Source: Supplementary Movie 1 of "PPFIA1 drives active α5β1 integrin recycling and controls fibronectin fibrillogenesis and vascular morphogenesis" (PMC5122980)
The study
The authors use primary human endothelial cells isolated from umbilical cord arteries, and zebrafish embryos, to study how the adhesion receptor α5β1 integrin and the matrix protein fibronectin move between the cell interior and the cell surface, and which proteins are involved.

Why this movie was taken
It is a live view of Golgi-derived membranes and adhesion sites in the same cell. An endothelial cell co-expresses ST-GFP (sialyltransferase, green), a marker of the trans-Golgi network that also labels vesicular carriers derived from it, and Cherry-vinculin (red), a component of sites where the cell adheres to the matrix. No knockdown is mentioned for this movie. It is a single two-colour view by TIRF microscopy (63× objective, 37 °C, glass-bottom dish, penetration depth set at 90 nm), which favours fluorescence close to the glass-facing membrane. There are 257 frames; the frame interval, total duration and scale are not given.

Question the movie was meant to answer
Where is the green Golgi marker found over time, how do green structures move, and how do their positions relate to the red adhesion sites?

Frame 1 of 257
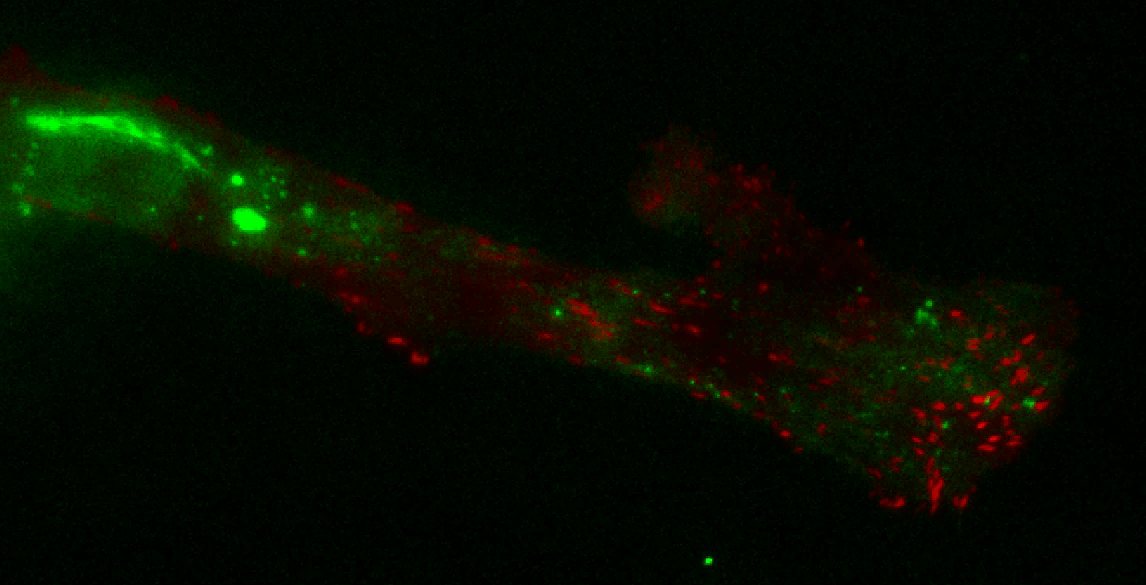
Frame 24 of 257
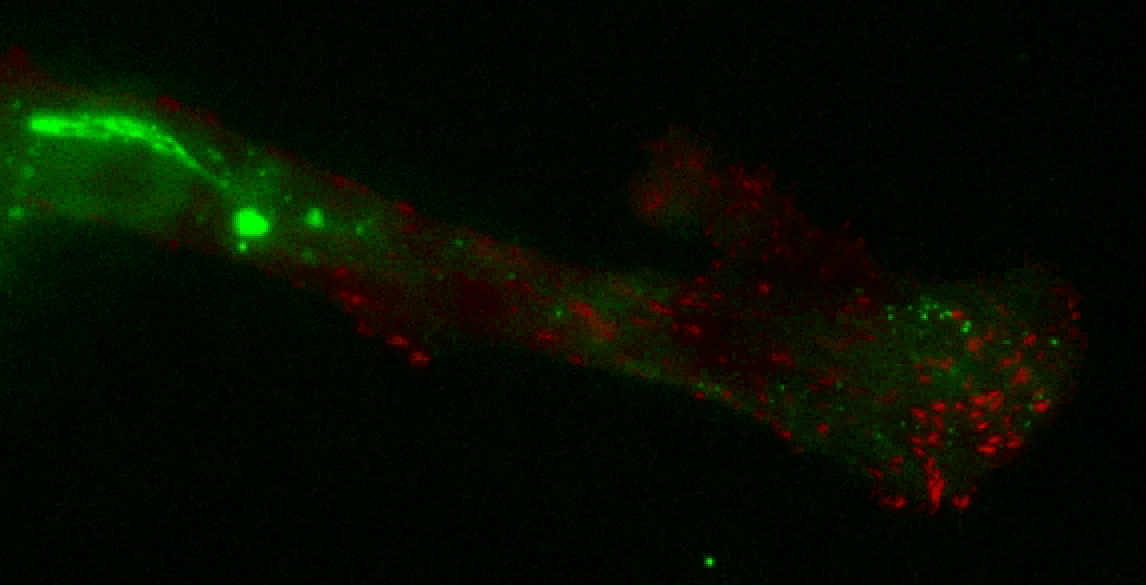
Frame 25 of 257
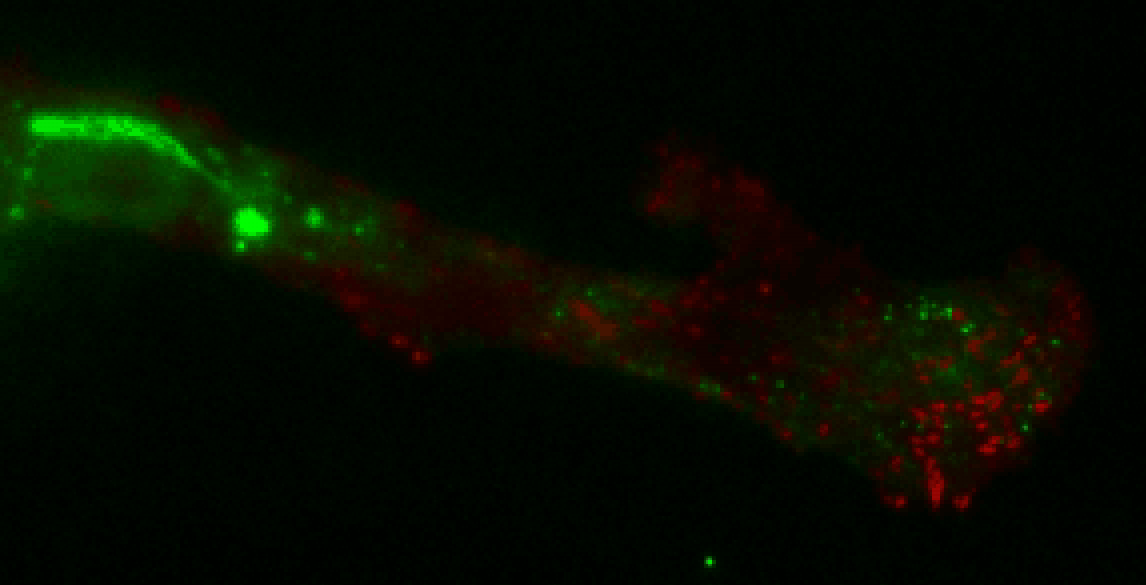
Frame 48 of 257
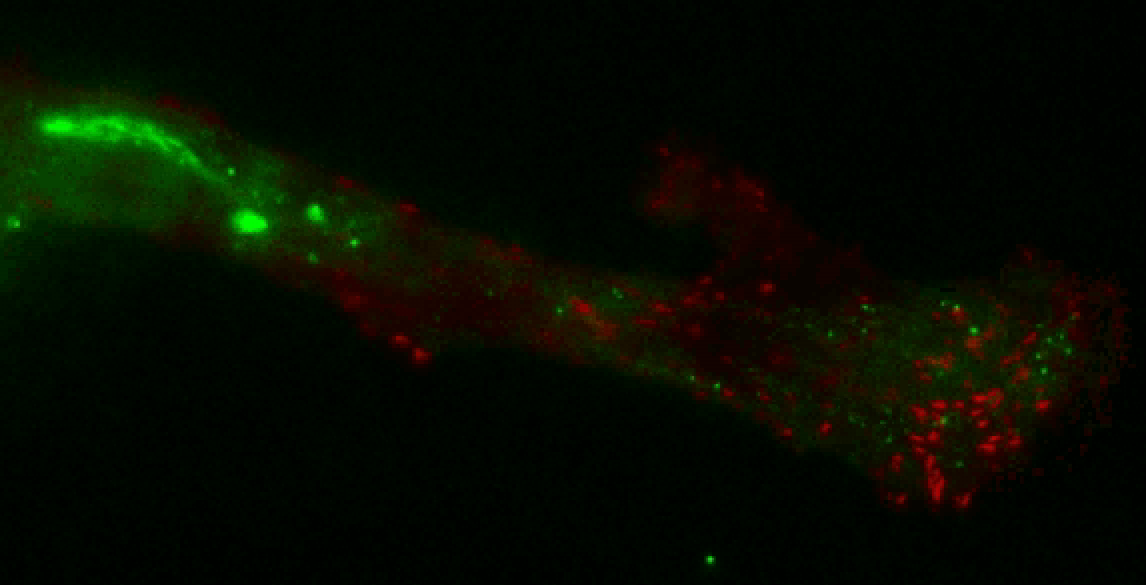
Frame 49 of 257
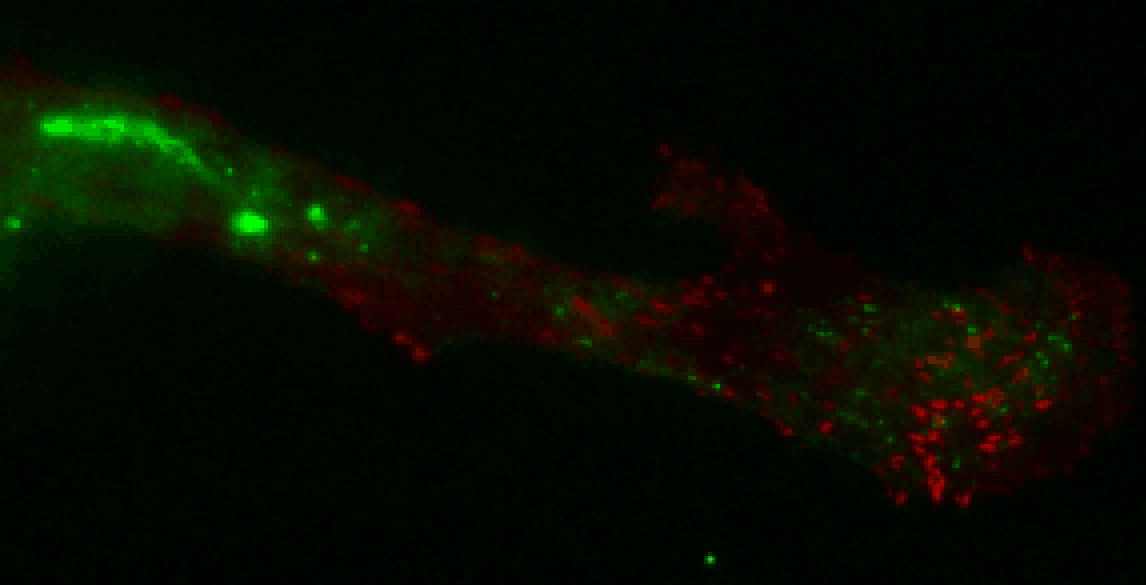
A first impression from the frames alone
The side lobe looks almost empty of ST-GFP puncta even before most of its retraction, while the broad end is rich in them. Seen: the side lobe carries vinculin close to the glass from the first frame, but distinct ST-GFP puncta are not evident in it in the sampled frames. The broad end has many throughout. The lobe then withdraws while the broad end spreads. Inference: the cell may exclude Golgi-derived membranes from a protrusion that is going to be lost, for example because few microtubules enter it, so membrane supply could mark the protrusion's fate before its shape does. From established knowledge, stable microtubules favour persistent protrusions. Alternatives: the lobe is too thin to hold carriers, or it was already retracting at frame 1 and had emptied earlier. This is one lobe in one cell.

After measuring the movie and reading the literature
Doomed side arm lacks vesicles, but unspecifically
In one blood-vessel cell, a side arm that is later pulled in shows almost no Golgi-derived vesicles, but the newly spreading edge that the cell keeps starts out just as empty, so emptiness alone does not tell which protrusion will be lost.

This is one lobe and one new lamella in one cell. The fate claim would need a microtubule label, a height label and many protrusions; none is available, and the one internal control goes against it.

An endothelial cell withdraws a side lobe while its broad end spreads. The first reader saw that the lobe lacks Golgi-derived puncta and proposed that missing membrane supply foretells its loss.

The observation holds. In frame 1 the lobe carries about as many vinculin patches as the broad-end core (48 and 50), yet no punctum passes a threshold that finds 35 in the core. Cell rims always have fewer carriers, so the lobe was compared with areas at the same distance from the edge. At frames 1, 25 and 49 none was seen, where 5 to 22 were expected depending on frame and reference. Added spots of moderate brightness would mostly have been detected; the dimmest could be lost. The video codec refreshes the quiet lobe only every 24 frames, and its area falls in steps at those frames. The evidence is thus a handful of snapshots, and 15% of the lobe is gone by the second.

The interpretation is not supported. The broad end sends out a lamella that is kept for the rest of the movie, within the field. At frame 49 it is larger than the lobe, has 23 vinculin patches, and contains no puncta where 7 to 10 were expected; at frame 97 again none, against 12 to 18. A few puncta enter between these frames, and from about frame 121 it holds four to eight. A protrusion that is kept therefore passes through the same empty state. Could the difference be that the lobe never fills? By then the lobe is too small to tell: at the lamella's own density at most half a punctum would be expected.

Puncta follow long paths along the body past the lobe root. The simplest account, inferred, is that carriers appear where transport tracks reach, and that lateral or new sheets lie beyond them. Prior emptying and height above the glass remain open.

The source paper prints this cell in Fig. 5b but does not mention the lobe; Supplementary Figs 3 and 6 add nothing on it. Supplementary Movie 2 has no retracting lobe. The nearest known result, also in endothelial cells, is unequal Rab6 carrier traffic between major and minor protrusions, dependent on CAMSAP2 (PMC5898915). What remains is a real but ordinary single example.

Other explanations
1. Poor microtubule entry into this lobe helps cause its loss (first reader). For: empty before most of the retraction; unequal vesicle traffic between protrusions is known in HUVECs. Against: the surviving lamella is equally empty at keyframes 25, 49 and 97; n = 1 of each fate; already shrinking. No microtubule label. About 12%.
2. The lobe had begun retracting and emptied before frame 1. For: 15% area loss by frame 25. Against: no clearance seen. Not excludable. About 13%.
3. Too thin, or lifted out of the 90 nm TIRF field. For: haze at the lobe tip suggests part is raised. Against: 48 vinculin patches lie in focus and the deficit survives edge-distance matching, a rough thickness proxy. Height not measured. About 12%.
4. Compression artefact alone. True for dim puncta and between keyframes; frame 1 and the added-spot test argue against it for bright ones. About 3%.

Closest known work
Nearest: PMC5898915 (passages read). HUVECs: GFP-Rab6A exocytotic vesicles move mainly towards the leading edge in 2D; in 3D, tracks were counted in the major (longest) and minor protrusions (20 and 17 cells), are highly asymmetric in controls and much less so without CAMSAP2, which also reduces protrusion persistence. Same: endothelial cells, post-Golgi carriers, unequal supply to protrusions, link to stability. Differs: Rab6 rather than ST, protrusion comparison in 3D, microtubule intervention. What is left as new: one 2D example of an adhesion-bearing lobe without carriers; no passage read tests whether carrier content predicts an individual protrusion's fate.
PMC7710357 (passages read): Rab6 vesicles need KIF5B and KIF13B to reach the periphery and KIF5B serves fresh microtubule ends poorly; a possible reason for late filling; no fate test.
PMC6605799 (passages read) and PMC6070338 (passages read): carriers and exocytosis at focal adhesions; no empty adhesive lobe in the passages read.
PMC7265309 (passages read): dendritic cells, local microtubule depolymerisation drives retraction of remote protrusions through Lfc and RhoA; no Golgi carriers.
PMC12227070 (abstract only): forcing Rab25 endosomes to the periphery promotes actin protrusion; not opened.

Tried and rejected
- Counting every frame as an independent sample of the lobe: rejected after the codec check.
- The 5 weak threshold-8 peaks in the lobe at frame 1: not accepted as puncta (none reaches 12, none at frame 25), though dim puncta cannot be ruled out.
- Edge proximity as full explanation: rejected at frames 1, 25 and 49 with two references.
- My earlier statement that the lobe's never filling differs from the lamella's filling: withdrawn, no power.
- Times in seconds: not attempted; no frame interval for the movie is given.
- Literature searches for a direct fate test: none found, within open titles and abstracts.

